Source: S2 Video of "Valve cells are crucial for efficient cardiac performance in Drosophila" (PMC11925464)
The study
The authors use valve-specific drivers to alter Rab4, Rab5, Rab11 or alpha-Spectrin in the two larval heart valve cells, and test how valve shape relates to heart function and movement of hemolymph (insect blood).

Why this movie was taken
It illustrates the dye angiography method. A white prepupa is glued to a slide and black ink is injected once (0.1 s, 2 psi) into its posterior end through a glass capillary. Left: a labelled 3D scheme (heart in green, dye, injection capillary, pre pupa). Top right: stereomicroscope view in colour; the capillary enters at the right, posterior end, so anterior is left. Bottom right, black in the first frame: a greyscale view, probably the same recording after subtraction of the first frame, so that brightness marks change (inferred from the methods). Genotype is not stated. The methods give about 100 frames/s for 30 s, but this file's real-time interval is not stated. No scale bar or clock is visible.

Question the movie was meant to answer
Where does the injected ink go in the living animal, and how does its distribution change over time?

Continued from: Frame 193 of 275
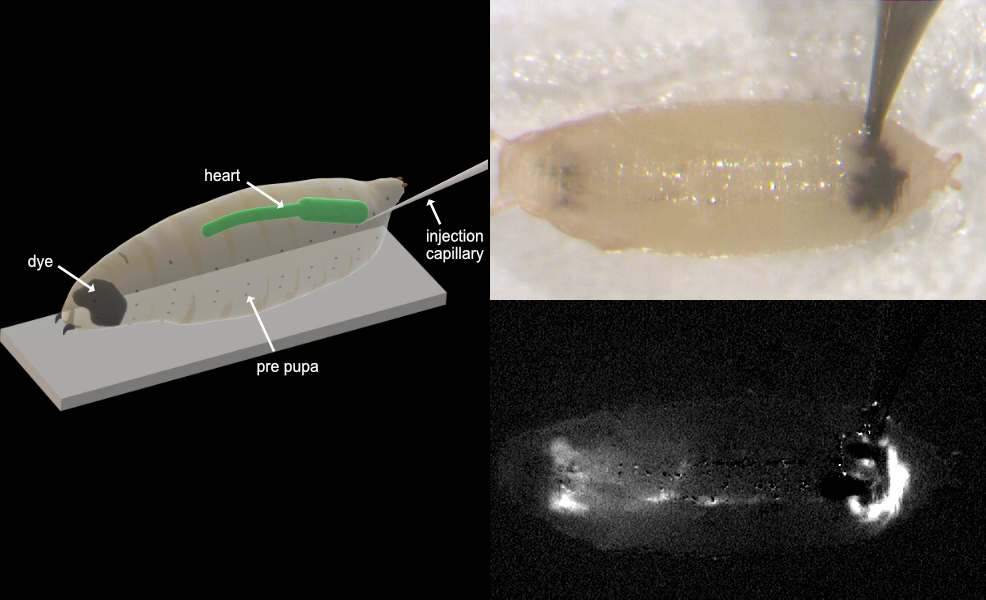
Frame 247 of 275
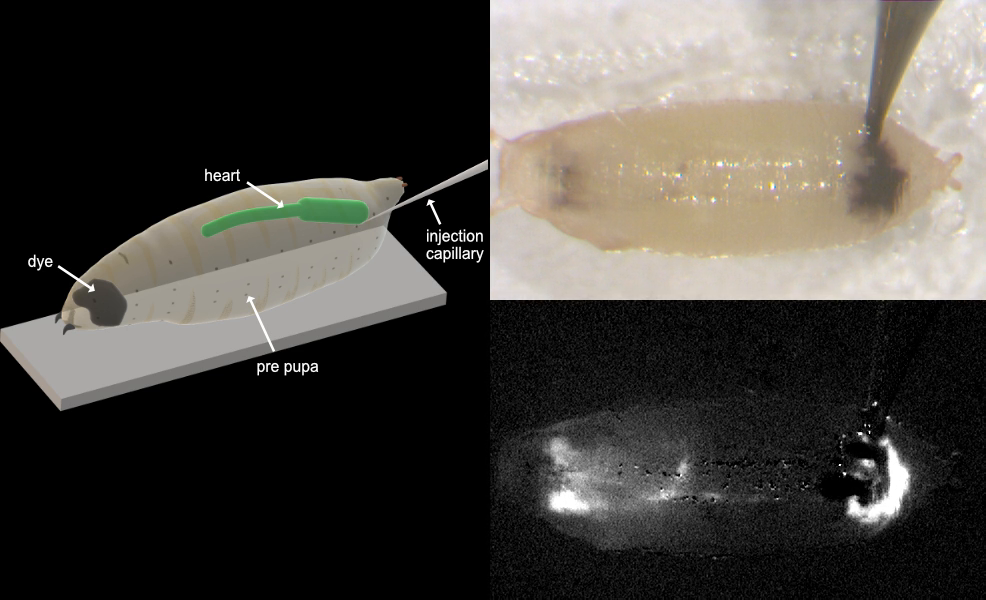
The heart is still pumping at much the same rate, but each beat now probably carries much less ink. Streaks still form at the pool, detach and reach mid-body within about four to six frames, ten to twelve frames apart. The bolus leaving the pool kept the contrast seen at frame 193 through the beat near frame 220, then lost about half of it at the next beat and most of the rest at the one near 243. With the rhythm preserved, the likely cause is that ink near the heart's inlets is running out, since the area ahead of the pool remains cleared. A smaller stroke volume cannot be excluded.

The head region keeps gaining ink: the patch on the flank away from the capillary is brighter, and the surrounding haze is denser. The spot beside the stall site has darkened again and now joins it as a distinct band across the midline at the haze's rear edge. The band persists through the beat, so ink is probably being retained there, perhaps along a tissue boundary or beside the vessel. That edge has barely moved rearward, so return flow remains unseen. No bolus visibly runs back, which still fits a working valve.

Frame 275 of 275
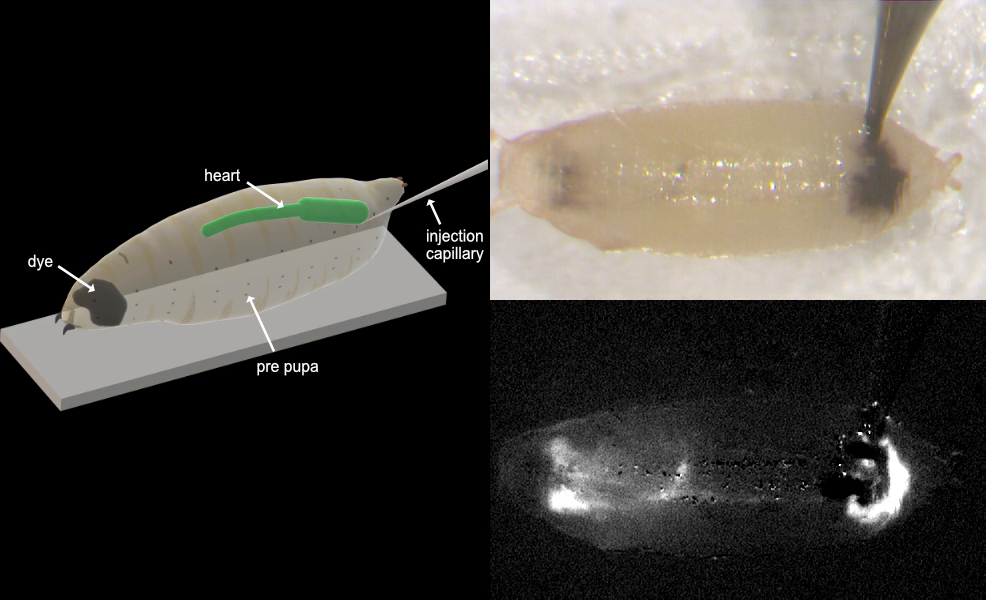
The heart probably completes two more cycles at the same rhythm, near frames 254 and 265, but the boluses are now almost too faint to follow. The first still reaches mid-body about six frames after it appears. The second leaves the pool and spreads to a position between pool and mid-body, where it stays for about four frames; its arrival at mid-body is not detectable before the movie ends. Ink held in the heart chamber before ejection could cause such a pause, but the signal is too close to noise to say so or to place the valve there. No ink visibly runs back.

The head patches and the band near mid-body persist, and the head signal has levelled off, so delivery has nearly stopped even though the beat goes on, as expected if the ink near the heart's inlets is used up. Overall, ink injected posteriorly is carried forward in pulses along the dorsal vessel and builds up in the anterior hemolymph. Return flow, valve closure and wall contraction remain unseen.

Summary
*Drosophila* circulates hemolymph in an open system: the dorsal vessel takes it up posteriorly and propels it toward the head. Ink already lay at the injection site at frame 1. Through frame 20 it crept only locally, gathering in a wedge at the front of the pool, just where pulses later left. Early head signals were probably movement of dark mouthparts, because light and dark spots appeared in pairs and came and went without building up.

A first faint pulse left the pool near frame 27 and a stronger one near 44, each emptying the wedge. Boluses then followed on the same track to the end, their spacing shortening from about 17 frames to 12 by frame 100 and 11 thereafter. Filling, detachment and repetition favor heart pumping over injection pressure. Boluses were densest near frame 100, had halved by 154, held level from about 190 to 220, then faded almost completely by 243. The steady rhythm suggests that ink near the heart's inlets ran out, while much of the pool remained and had spread rearward. Head ink appeared from about frame 70 on the flank away from the capillary and about frame 100 on the other, filled about the front two fifths of the body by frame 154, and levelled off after about 250. No ink visibly ran back, which fits working valve cells, but the valve itself was never seen.

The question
The movie answers this clearly for forward transport and partly overall. Ink injected posteriorly first stays near the injection site (frames 1–26), then travels forward in repeated pulses along a confined track (from about frame 27 to the end). It accumulates beside the mouthparts and in a haze behind them (frames 108–275), while some spreads rearward around the pool. The heart is the best explanation, although its wall is not visible. Return through the body cavity is not seen and may be too dilute to detect. Without genotype, comparison animals or a known time interval, the movie cannot show how valve shape affects flow or give a heart rate in beats per second.

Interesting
1. *Uneven head filling.* Ink appears earlier and becomes denser on the flank away from the capillary, with an abrupt rise just after frame 141. The bolus track lies toward that side, by about a third of the half-width posteriorly and less anteriorly, so outflow may be asymmetric, or the animal may be rolled. The asymmetry is clear, its cause uncertain. Injecting from the opposite side and imaging a labelled aorta would test this.

2. *A place where ink stops.* Each well-seen bolus slows at mid-body and lingers for several frames, and ink persists just ahead of it. A spot there grows to frame 165, partly clears, then returns as a band (frames 247–275). Ink may be held at an aortic opening, a tissue boundary or on cells. Retention is fairly certain, its site is not. Optical sections with labelled vessel, valve cells and hemocytes could locate it.

3. *A beat that speeds up after injection.* Bolus spacing falls by about a third over the first six or so pulses, then stays steady. The heart may be recovering from the puncture or from added fluid volume; uneven frame timing in the file cannot be excluded. The shortening is clear in frames, its cause is not. Recording wall movement before and after injection at a known frame rate would test this.

